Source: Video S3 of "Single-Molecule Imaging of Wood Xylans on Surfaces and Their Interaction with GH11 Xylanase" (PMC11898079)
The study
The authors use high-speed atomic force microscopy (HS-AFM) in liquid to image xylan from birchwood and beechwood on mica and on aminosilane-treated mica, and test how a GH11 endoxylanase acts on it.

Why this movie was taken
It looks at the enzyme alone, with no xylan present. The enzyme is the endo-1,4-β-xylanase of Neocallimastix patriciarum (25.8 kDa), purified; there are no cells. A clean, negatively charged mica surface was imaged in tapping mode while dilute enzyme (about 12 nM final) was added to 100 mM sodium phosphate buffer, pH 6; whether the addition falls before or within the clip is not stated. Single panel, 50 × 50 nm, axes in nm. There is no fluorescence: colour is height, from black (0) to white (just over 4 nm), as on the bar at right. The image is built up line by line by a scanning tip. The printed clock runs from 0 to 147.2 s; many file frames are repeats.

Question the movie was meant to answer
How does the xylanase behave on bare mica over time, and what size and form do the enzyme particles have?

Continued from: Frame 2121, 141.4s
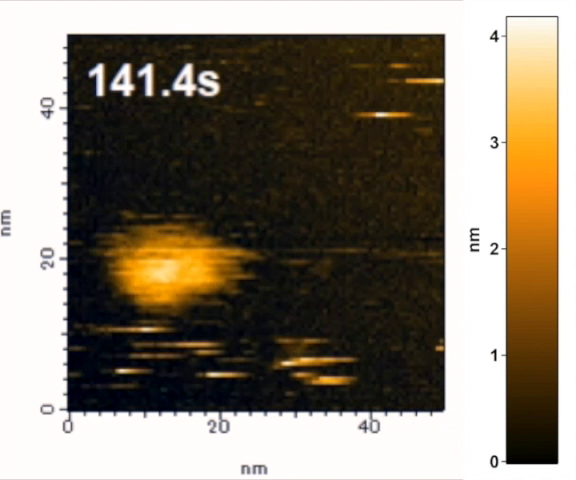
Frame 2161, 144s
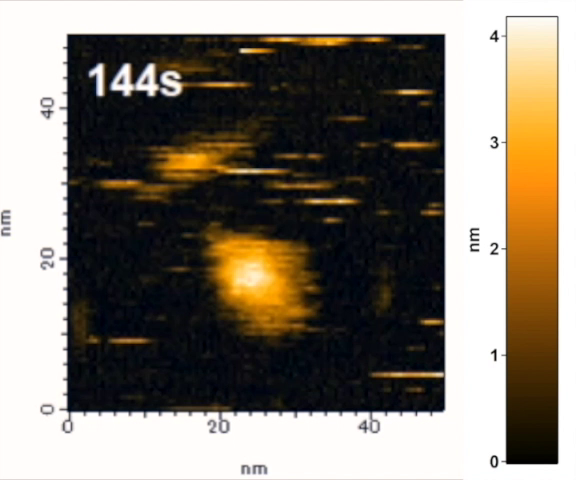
The xylanase cluster opens, closes and slides while single enzymes briefly visit nearby mica. At 142.2 s two lobes lie about 7 nm apart; they blend by 142.8 s, smear into a ragged body roughly 20 nm wide at 143.2 s, then tighten to about 12 by 14 nm. From 142.2 s two faint spots stay within about 1 nm, so the cluster's 3–4 nm shift toward the nearer one is real. A visitor joining or leaving could explain the ragged stage, but so could motion under the tip.

A globule about 6–7 nm wide appears near that spot at 143.2 s and is gone by 143.6 s, when a larger one has settled on the cluster's other side. By 144 s only a slanted fragment remains, some 6 nm closer, probably the same molecule hopping mid-scan. These visitors, only about 2.5–3 nm high, are plausible monomers; the cluster's greater breadth supports more than one. Its peak near 4 nm may mean partial overlap or tilting, though imaging variation remains possible.

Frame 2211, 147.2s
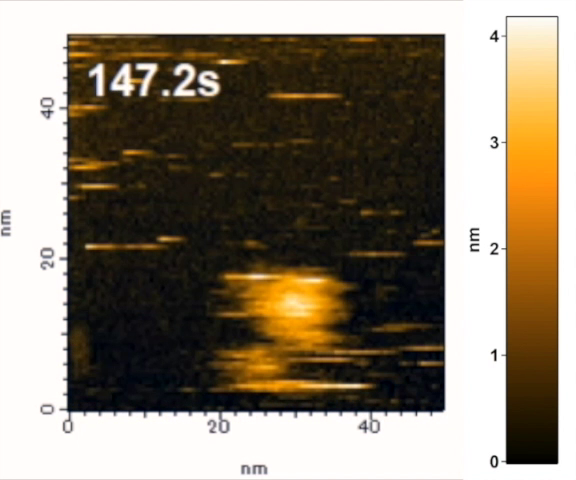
The xylanase ends the movie still trading weak contacts with the mica, and with each other. The cluster is round and 13–14 nm across at 145.2 s, slides about 6 nm and spreads obliquely to about 17 nm at 145.6 s, then tightens 4–5 nm further along by 146.2 s. The far faint spot shifts only 1–2 nm meanwhile, so this is mostly real motion. By 147.2 s a ragged 2.5–3 nm body adjoins it, about 9 nm away and cut flat, as expected if a molecule docked, separated or hopped mid-scan.

A visitor at the image edge stays from at least 144.8 s to 147 s and is then gone, while another, at 144.6 s, is gone by 144.8 s, so single holds range from a fraction of a second to over two seconds.

Overall, the small globules, near 3 nm high, fit monomers, and the larger cluster a loose, reversible association. Without xylan to grip, nothing here shows directed or processive motion. The tip may contribute throughout: in other work, high-speed scanning broke even biotin–streptavidin bonds, so much weaker contacts such as these could be disturbed (PMC7496922).

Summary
GH11 xylanase molecules repeatedly land on bare mica, move and leave, probably through weak, partly screened electrostatic contacts. At 0 s almost all signals are one- or two-line streaks, probably visitors that did not stay for the next scan line. Whole particles appear from about 1 s, and two share the surface at 8–8.4 s. One then shifts relative to its neighbour and the faint patch (8.8–9.6 s), so image drift cannot explain the move.

Three particles are distinct at 12.2 s. Two join by 19.2–19.6 s and stay together in every view until 40.2–40.8 s, when one lobe pulls off as a separate globule. The larger piece walks away at 45.2–46.4 s, and a pair forms again at 49.6–50 s. Another separation, at 57.6–58 s, leaves one particle that keeps its site from 60.2 to 77.6 s, then comes apart and is gone by 85.4 s. The scan area then moves, and a larger cluster comes into view at about 91 s. It stays to 147.2 s, changing shape, hopping and gaining or losing lobes (93.6, 117.4–117.6, 138–140 s), although molecules may have been exchanged unseen. Other bodies come and go throughout, as at 105.6–105.8 s. There is no overall build-up toward a covered surface.

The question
The movie answers partly. Behaviour is fairly clear: the xylanase binds bare mica weakly and reversibly. Most contacts last a line or two (0 s), lone globules stay from a fraction of a second to a few seconds (12.2–15.6, 41–45 s), and the longest nearly fixed hold is about 17 s (60.2–77.6 s). The late cluster, less fixed, stays in view for about 56 s. Motion is local and undirected, and the tip may contribute.

Size is answered less well. Small globules are about 6–10 nm wide and 2.5–3.5 nm high; the height suits a 25.8 kDa monomer, with width inflated by the tip. Larger forms, 12–17 nm long but seldom above 4 nm high (19.6, 94.4, 125.8, 147.2 s), suggest side-by-side association. The best support is clusters that divide into pieces whose volumes add up to the whole (40.8, 93.6 s). Particle volumes also vary with imaging, so the number of molecules is unproven.

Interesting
1. Enzymes pair and part repeatedly (19.2–40.8, 49.6–58, 93.6, 138–142.8 s), and clusters outlast small visitors. Shared contacts may slow escape. Confidence is fairly high for reversible association, low for longer holding. Dwell time against particle volume at several enzyme concentrations would test it; light scattering or mass photometry would show whether pairs exist in solution.

2. Surface motion is slow and interrupted: hops of about 7–15 nm between pauses, as at 16.2–17.8 s and 135.6 s. This could mean sliding over uneven contacts, detachment and relanding, or tip pushing; high-speed scanning can break even biotin–streptavidin bonds (PMC7496922). Confidence is high that particles move, low about how. Varying tapping force, scan direction, salt and pH would separate these.

3. A patch about 1 nm high outlasts most enzymes, from 8.8 s until it leaves the view after 87.4 s. The fainter spots seen later come in as the scan area moves, so they are probably different marks rather than a worn remnant. They could be flattened enzyme, fragments, contaminants or surface defects; confidence in their identity is low. Enzyme-free buffer on the same mica would help.

